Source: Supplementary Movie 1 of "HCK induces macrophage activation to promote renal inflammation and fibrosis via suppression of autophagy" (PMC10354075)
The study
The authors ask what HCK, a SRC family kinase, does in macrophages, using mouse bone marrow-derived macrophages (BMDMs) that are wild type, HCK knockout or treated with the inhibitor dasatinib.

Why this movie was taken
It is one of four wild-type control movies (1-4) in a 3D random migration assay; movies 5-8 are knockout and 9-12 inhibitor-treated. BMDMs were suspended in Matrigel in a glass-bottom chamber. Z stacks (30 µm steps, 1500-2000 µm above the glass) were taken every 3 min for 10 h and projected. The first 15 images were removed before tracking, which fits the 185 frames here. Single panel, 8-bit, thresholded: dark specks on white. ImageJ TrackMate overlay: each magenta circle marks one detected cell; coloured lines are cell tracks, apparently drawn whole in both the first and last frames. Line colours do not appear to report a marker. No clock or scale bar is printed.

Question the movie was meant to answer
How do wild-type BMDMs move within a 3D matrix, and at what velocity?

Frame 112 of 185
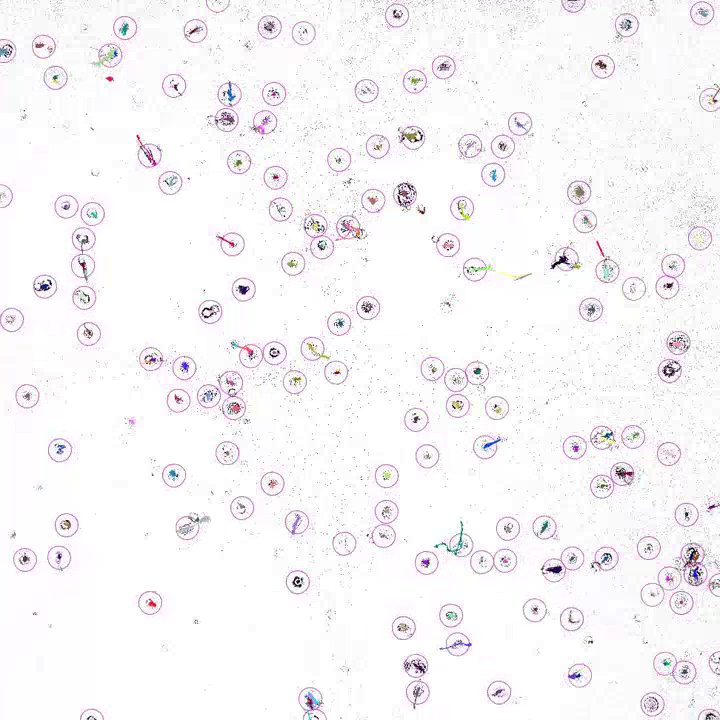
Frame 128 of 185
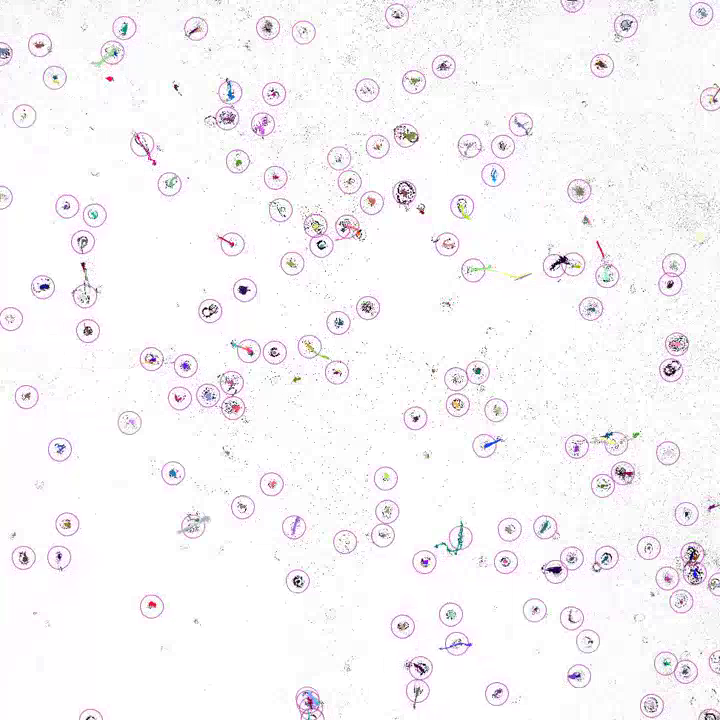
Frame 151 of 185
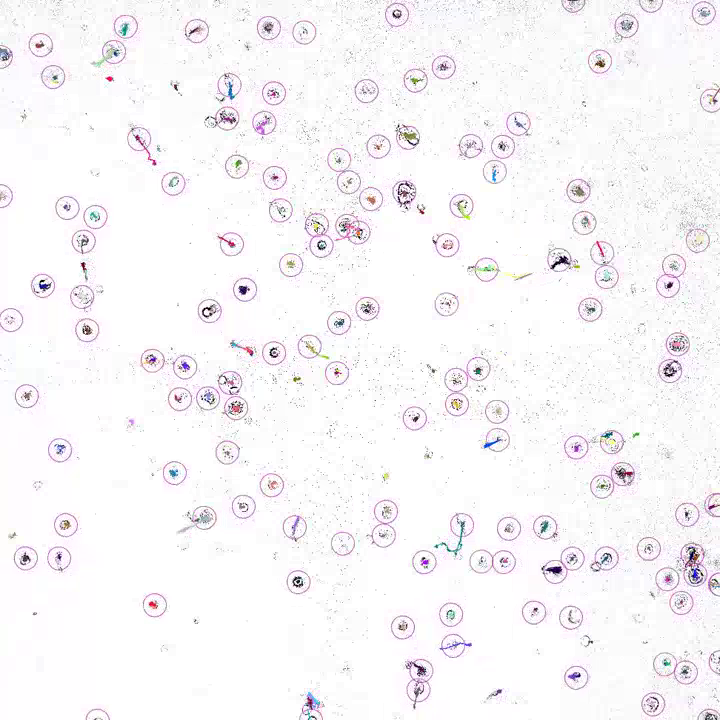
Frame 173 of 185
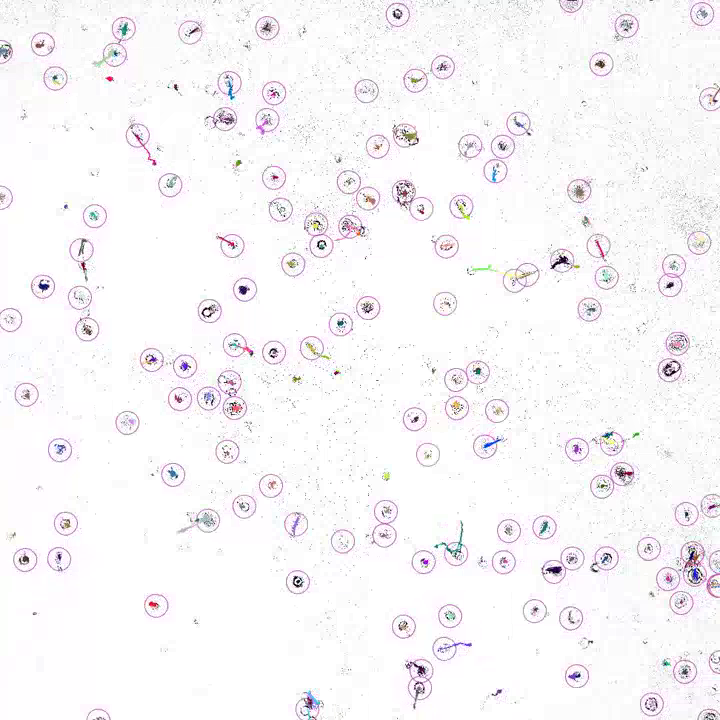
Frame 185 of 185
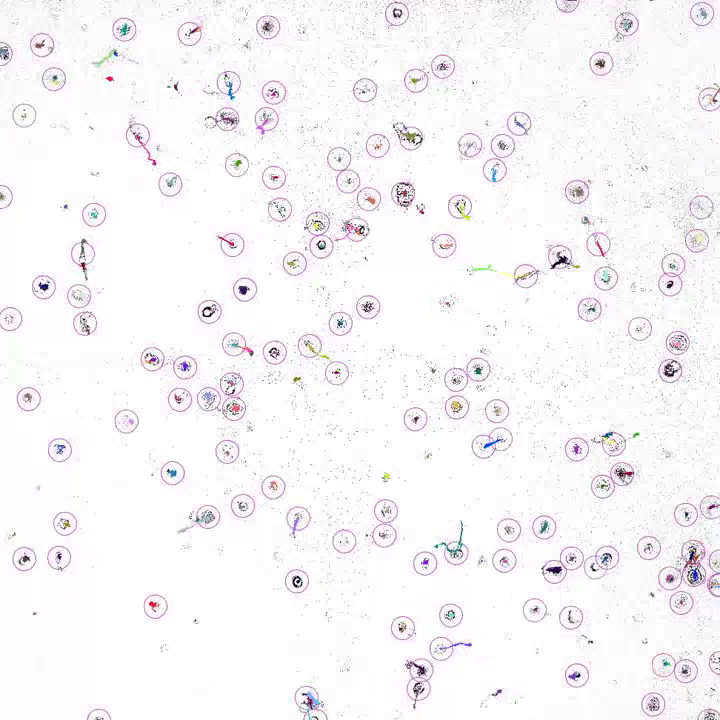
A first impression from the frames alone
A slow cell reverses and makes a brief fast run as a very thin, stretched body. Seen: this cell creeps one way for hours, then a thin body goes the opposite way and covers about two circle widths, nearly one of them within about 24 minutes. Its starting site then carries no detection circle. It stops short of the overlapping pair to its right, still stretched. Established: macrophages in dense matrices can move in an elongated mesenchymal mode. Inference: the contrast in speed suggests a switch of state, such as repolarisation after contact, entry into an easier channel, or attraction toward the next cells. Identity is not fully secure because bodies overlapped near the start.

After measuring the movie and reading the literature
One macrophage crept left, then reversed fast
One wild-type mouse macrophage in gel crept left for about two hours, stalled, pulled in its left end and extended its right end within one 3-minute step, and about 45 minutes later slid right roughly six times faster than it had crept.

First, what counts against a broad claim. Across 20 elongated tracks in five movies, macrophages were not faster on ground they had already visited; only 6 of 20 were. A pre-set count of outward against return speed at every turn was not run, and no raw z stacks or matrix label exist here. So I claim one reversal, with a few similar cases, and no cause.

The reversal itself is real. The cell begins round, creeps left for about two hours while lengthening, and stalls for about 30 frames over the site of a neighbour. That neighbour had abruptly lost its dark contrast at frame 21 and remains as a faint still ring. The first reader's vacated start site therefore holds an older object; a dead cell or cavity is a guess.

The turn is sharp. Between frames 134 and 135 the left end retreats 6 px and the right end advances 7 px. The right tip probes and withdraws for about 15 frames. From about frame 150 the whole body leaves to the right, its front moving 1.9 px per frame and its centre at about six times the creep. It ends stretched, short of the pair on the right. Drift is zero. With the published 40 µm detection diameter the run is about 1.2 µm/min, an ordinary speed beside random macrophages on collagen. The creep is the slow part. The cell was already long before it ran, so a change of migration mode is not shown.

Four other cells turned in a similar way. In Movie 2 (wild type) one went out at about 0.4 px per frame, came back at about 2.3, and then shuttled. In Movie 5 (knockout) one went out at about 0.6 and back at about 2.2. Two messier cases lie in Movie 3 and in the main movie. All were picked by eye, so they give no rate; the one knockout cell shows only that such a turn can occur without HCK.

An opened path could ease the way back; macrophages are known to make paths in dense matrix, and cells on patterned surfaces reverse at the edge of visited ground. Yet the index cell stayed fast on ground it had not occupied, so a pre-existing weak line fits equally well. Contact with the faded neighbour is possible and untested.

The source paper gives mean velocities, and its overlay splits this cell into separate tracks. I rate it a new case of a known kind.

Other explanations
Not exclusive of each other except 1, 2 and 6. 1) A different cell from another depth: about 12%; against it, the continuous band and loss of the elongated body from the start site; a swap during overlap with the ring (f92-150) cannot be excluded without raw stacks. 2) Only a process extends: about 5%; the rear is at 505-513 by f173-185. 3) Pre-existing weak line in the Matrigel contributes: about 50%; fits speed on new ground, untested. 4) Contact with the faded neighbour at x=472 triggers the turn: about 25%; timing fits, but the Movie 5 and Movie 2 turns have no evident partner at the turning point. 5) Attraction to the pair at right: about 10%; front stalls at x about 544, short of it. 6) Drift, focus or codec artefact: under 3%; zero drift.

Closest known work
Nearest: PMC8257581 (opened, passages): cells such as MDCK on 1D and 2D patterns reverse at the edge of visited ground and run persistently within it; same back-and-forth on own ground, but 2D, not macrophages, at roughly constant speed. PMC4594015 (opened, passages): macrophages in dense matrix are elongated, use proteases and create paths; same cell type and setting, no reversal kinetics. PMC5936769 (opened, passages): dendritic cells elongate in Matrigel; says macrophages form tunnels in dense matrix. PMC6478854 (opened, passages): random macrophages on collagen average 1.44-1.64 µm/min, so the run's speed is ordinary. Abstract openings only: PMC8115330, PMC12264731, PMC6167950. Left as new: the measured timing of one turn (end swap in one 3-min step, about 45 min delay, about 6-fold speed ratio) and 4 similar but hand-picked turns.

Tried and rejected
Visited ground is faster in general: not supported, 6 of 20. Of the hand-picked turns, the Movie 3 cell at (324,429) was slower on visited ground on average (0.27 versus 0.44), so I do not count it; the Movie 2 cell also scored slower (0.30 versus 0.48), but its automatic track ended at f112. Running cell left its own remnant at x=472: rejected, the ring predates it. Two other fast candidates were different: Movie 5 at (428,91), a rounded object hopping throughout, and Movie 9 at (246,584), a rounded cell in crowded ground. First circle detector missed many circles and was replaced; the second still gives false circles near dense lines, and large steps may be spot swaps. Not run: a pre-set turn-by-turn count of out and return speeds, and burst rates between WT, KO and dasatinib.

